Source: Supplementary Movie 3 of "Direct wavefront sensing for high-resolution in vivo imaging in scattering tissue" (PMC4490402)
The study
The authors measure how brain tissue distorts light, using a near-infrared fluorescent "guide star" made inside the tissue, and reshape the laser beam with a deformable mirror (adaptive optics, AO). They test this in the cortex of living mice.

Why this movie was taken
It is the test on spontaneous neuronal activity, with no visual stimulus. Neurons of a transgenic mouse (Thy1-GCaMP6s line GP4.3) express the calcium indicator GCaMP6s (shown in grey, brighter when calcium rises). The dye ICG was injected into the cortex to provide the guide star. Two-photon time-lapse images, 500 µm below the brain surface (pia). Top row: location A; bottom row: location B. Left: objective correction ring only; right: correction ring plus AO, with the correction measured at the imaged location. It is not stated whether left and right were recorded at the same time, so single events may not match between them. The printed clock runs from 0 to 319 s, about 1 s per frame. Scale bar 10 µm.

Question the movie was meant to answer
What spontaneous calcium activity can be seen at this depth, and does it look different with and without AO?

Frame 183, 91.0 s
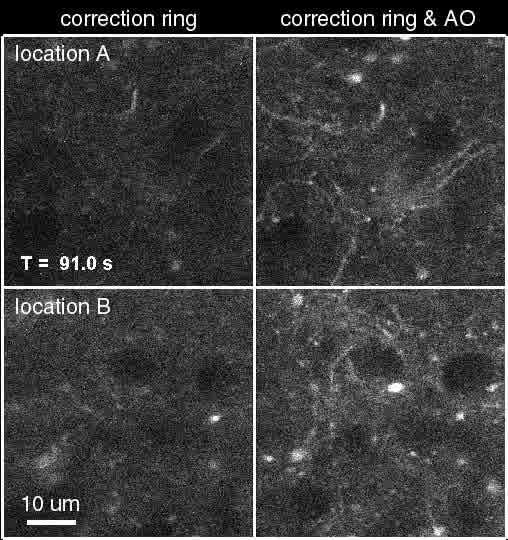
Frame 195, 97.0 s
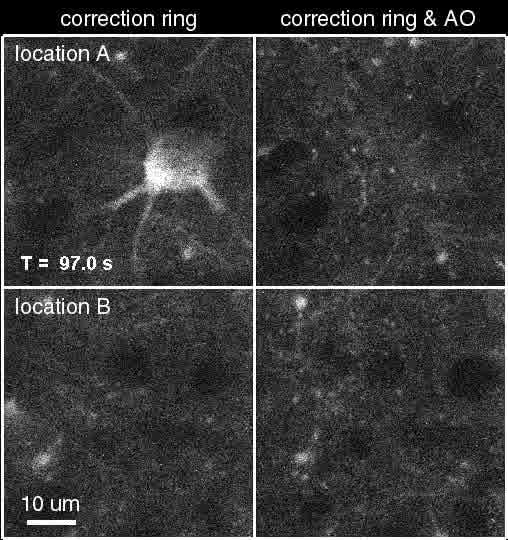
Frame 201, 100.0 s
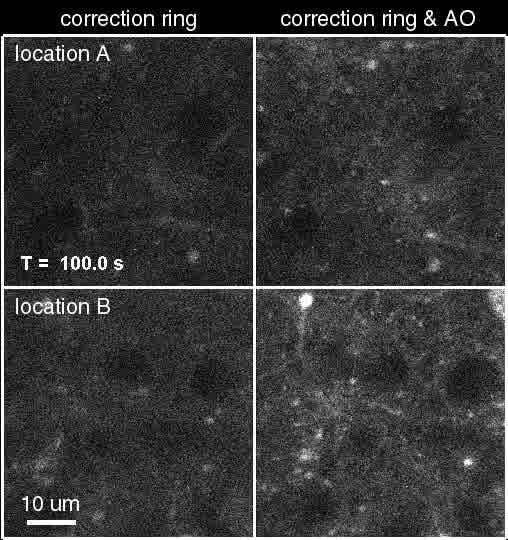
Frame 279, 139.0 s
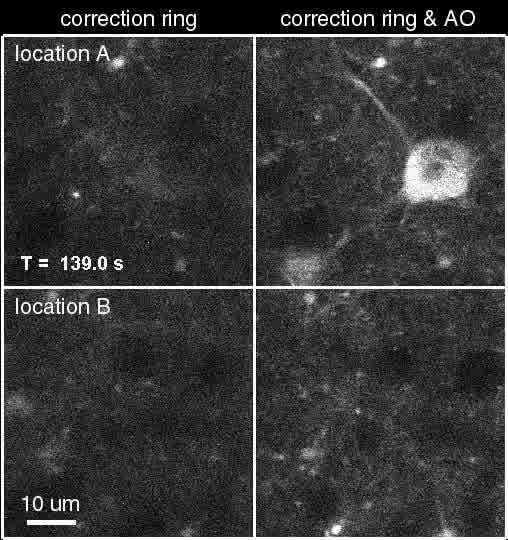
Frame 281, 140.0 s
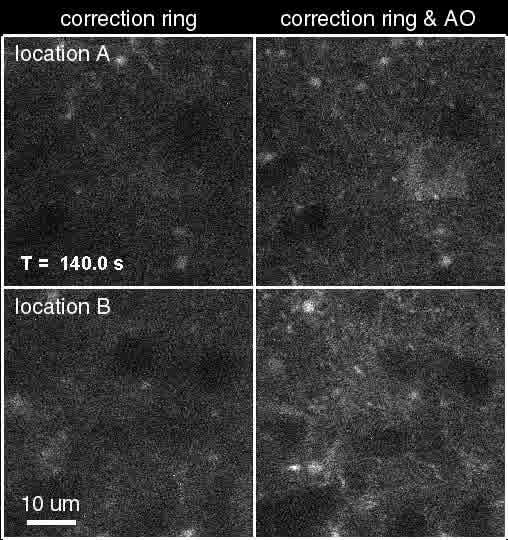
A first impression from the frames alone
The same thin neurites light at 91 and 251 s in both locations, with a probable intermediate return at 171 s. With AO at 91 s, a long curved neurite ending in a hook shows in A, while a neurite bends past the left dark cell in B. At 251 s very similar shapes are lit in the same places in both locations. The notes record a thin curved neurite in both A views at 171 s and a short curved one in both at 252 s; without AO a short hook shows at 91 s. The spacing is about 80 s. This is the clearest single-structure case for a repeating sequence, because these thin neurites are dark in nearly all other sampled frames. Whether the 171 s neurite is the same one is inference.

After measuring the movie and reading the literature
"Spontaneous" brain movie keeps a visual-stimulus beat
A thin nerve fibre lights near 11, 91, 171 and 251 s in two recordings of the same spot, and 88-89 of 240 bright sites in this "spontaneous" movie keep the exact 10 s beat of the moving-stripe display used elsewhere in the paper, so part of the activity was probably driven by vision.

Two tests limit the claim. The stimulus log is unpublished, so nobody outside can check directly whether gratings were on. And a blind count of sites that repeat in the same 10-s slot of all four 80-s cycles gives 8 of 240, against 4.8 by chance (p=0.077). The hook's 80-s repeat is real as a sighting but is not, alone, proof of a sequence.

The sighting itself holds. With AO the hooked neurite in A lights at 11-13, 91-94, 173 and 251-253 s; without AO at 12-13, 91-93, 170 and 252-254 s. It also fires at other times. The obvious neurite at 171 s without AO is a different one. In B the bent neurite lights in 3 of 4 cycles, not at 171 s.

The stronger result is a 10-s beat. In 4 of 4 panels, automatically picked sites share a power peak at exactly 10.0 s. Individually, 88 of 240 sites are locked, against 1 and 3 of 240 at control periods of 9 and 11 s. The peak survives in low-motion frames and both halves, and the printed header lacks it. Ring-only and AO recordings agree in 10-s phase in 2 of 2 locations, although they were not simultaneous: cell bodies flash at 139 s in one and 97 s in the other only. An outside clock is the simplest cause.

The paper describes such a clock: eight gratings, 5 s on and 5 s black, 80 s in all. Movie 3 lasts four such cycles, and the evoked Movies 4-6 have the beat in 5 of 6 panels. I put about 87% on gratings having run during Movie 3. That is inference.

Several measurements temper it. An 80-s repeat beyond the beat appears between recordings in both locations (p=0.0025), but disappears when the first two slots are dropped; direction preference is therefore untested. The beat is weaker than in the evoked movies, two backgrounds lack it, and its phase differs by 1-4 s from theirs. The hook may be an OFF response, like ROI iii in Fig. 3b, but grating onset times in Movie 3 are unknown.

The paper calls this movie spontaneous and plots nothing from it. Grating-driven neuropil and cells in this mouse line are known (PMC5519560). What is left as new is a caution: until a log is seen, this movie should not serve as a stimulus-free record.

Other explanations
1. Motion on a stimulus or machine clock bringing structures into focus (about 5%). For: frame-to-frame motion in A AO is 10-s modulated (p=0.01), and the first-slots effect could be a plane shift at each cycle start. Against: 3 of 4 panels have no motion beat (p=0.28-0.70), beat survives in low-motion frames in 4 of 4, sites differ in phase, no visible shift at 80/160/240 s. z motion itself was not measurable.
2. Internal rhythm or replay after earlier gratings, none on (about 3%). For: the caption. Against: exactly 10.0 s and equal phase in non-simultaneous recordings.
3. Video, laser or scan artefact, or monitor light leak (about 3%). For: image sharpness has a 10-s component, A AO void weakly so. Against: header flat, site phases differ, background subtracted. Monitor leak would itself show that the stimulus ran.
4. Chance (about 2%). For the hook's 80 s alone chance is a serious rival: 8 of 240 sites against 4.8 expected. It cannot explain the 10-s beat (88 of 240 against 1-3 at control periods).

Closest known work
PMC4490402 (source, opened): nearest. Same line, laboratory, similar depth and the 80-s protocol; plots evoked neurite transients, including post-grating ones. Differs: iRFP movies; Movie 3 is labelled spontaneous.
PMC5519560 (opened, passages): nearest other paper; grating-driven neuropil and cell responses in mouse V1, including Thy1-GCaMP6s 4.3. Differs: 0.5 s stimuli, layer 2/3, no ICG, no supposedly spontaneous record.
PMC7092962 (abstract only): grating responsiveness rises from layer 2 to 4.
PMC7728401 (abstract only): separating evoked from spontaneous calcium activity.
Left as new: only that this particular 'spontaneous' movie carries the protocol's 10-s beat. Title/abstract searches (24-26, 29-31, 33) found no report of it; absence there is weak evidence.

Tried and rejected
Results against or null: blind count of sites repeating in 4 of 4 cycles not significant (8 of 240 vs 4.8, p=0.077); 3 of 4 cycles p=0.06-0.37. 80-s identity lost without slots 0-1. B AO same-slot test p=0.12. Active-pixel fraction 10-s fold: A ring p=0.41, A AO 0.06, B ring 0.03, B AO 0.008. Ring-only backgrounds show no beat. Phase of the site-averaged trace wanders between cycles. My first report said background phase matched the evoked movies within 1-2 s; the direct comparison does not support that and I withdraw it. Power of the controls in the same comb is far larger (5-28 times the median in 5 panels) than in Movie 3 (2.8-8.1). First registration run gave no output; first cross-recording run failed on array size. Registration is rigid and reached its 16-pixel limit in 3-11 frames per panel. Only every second file frame was available (1 s steps).

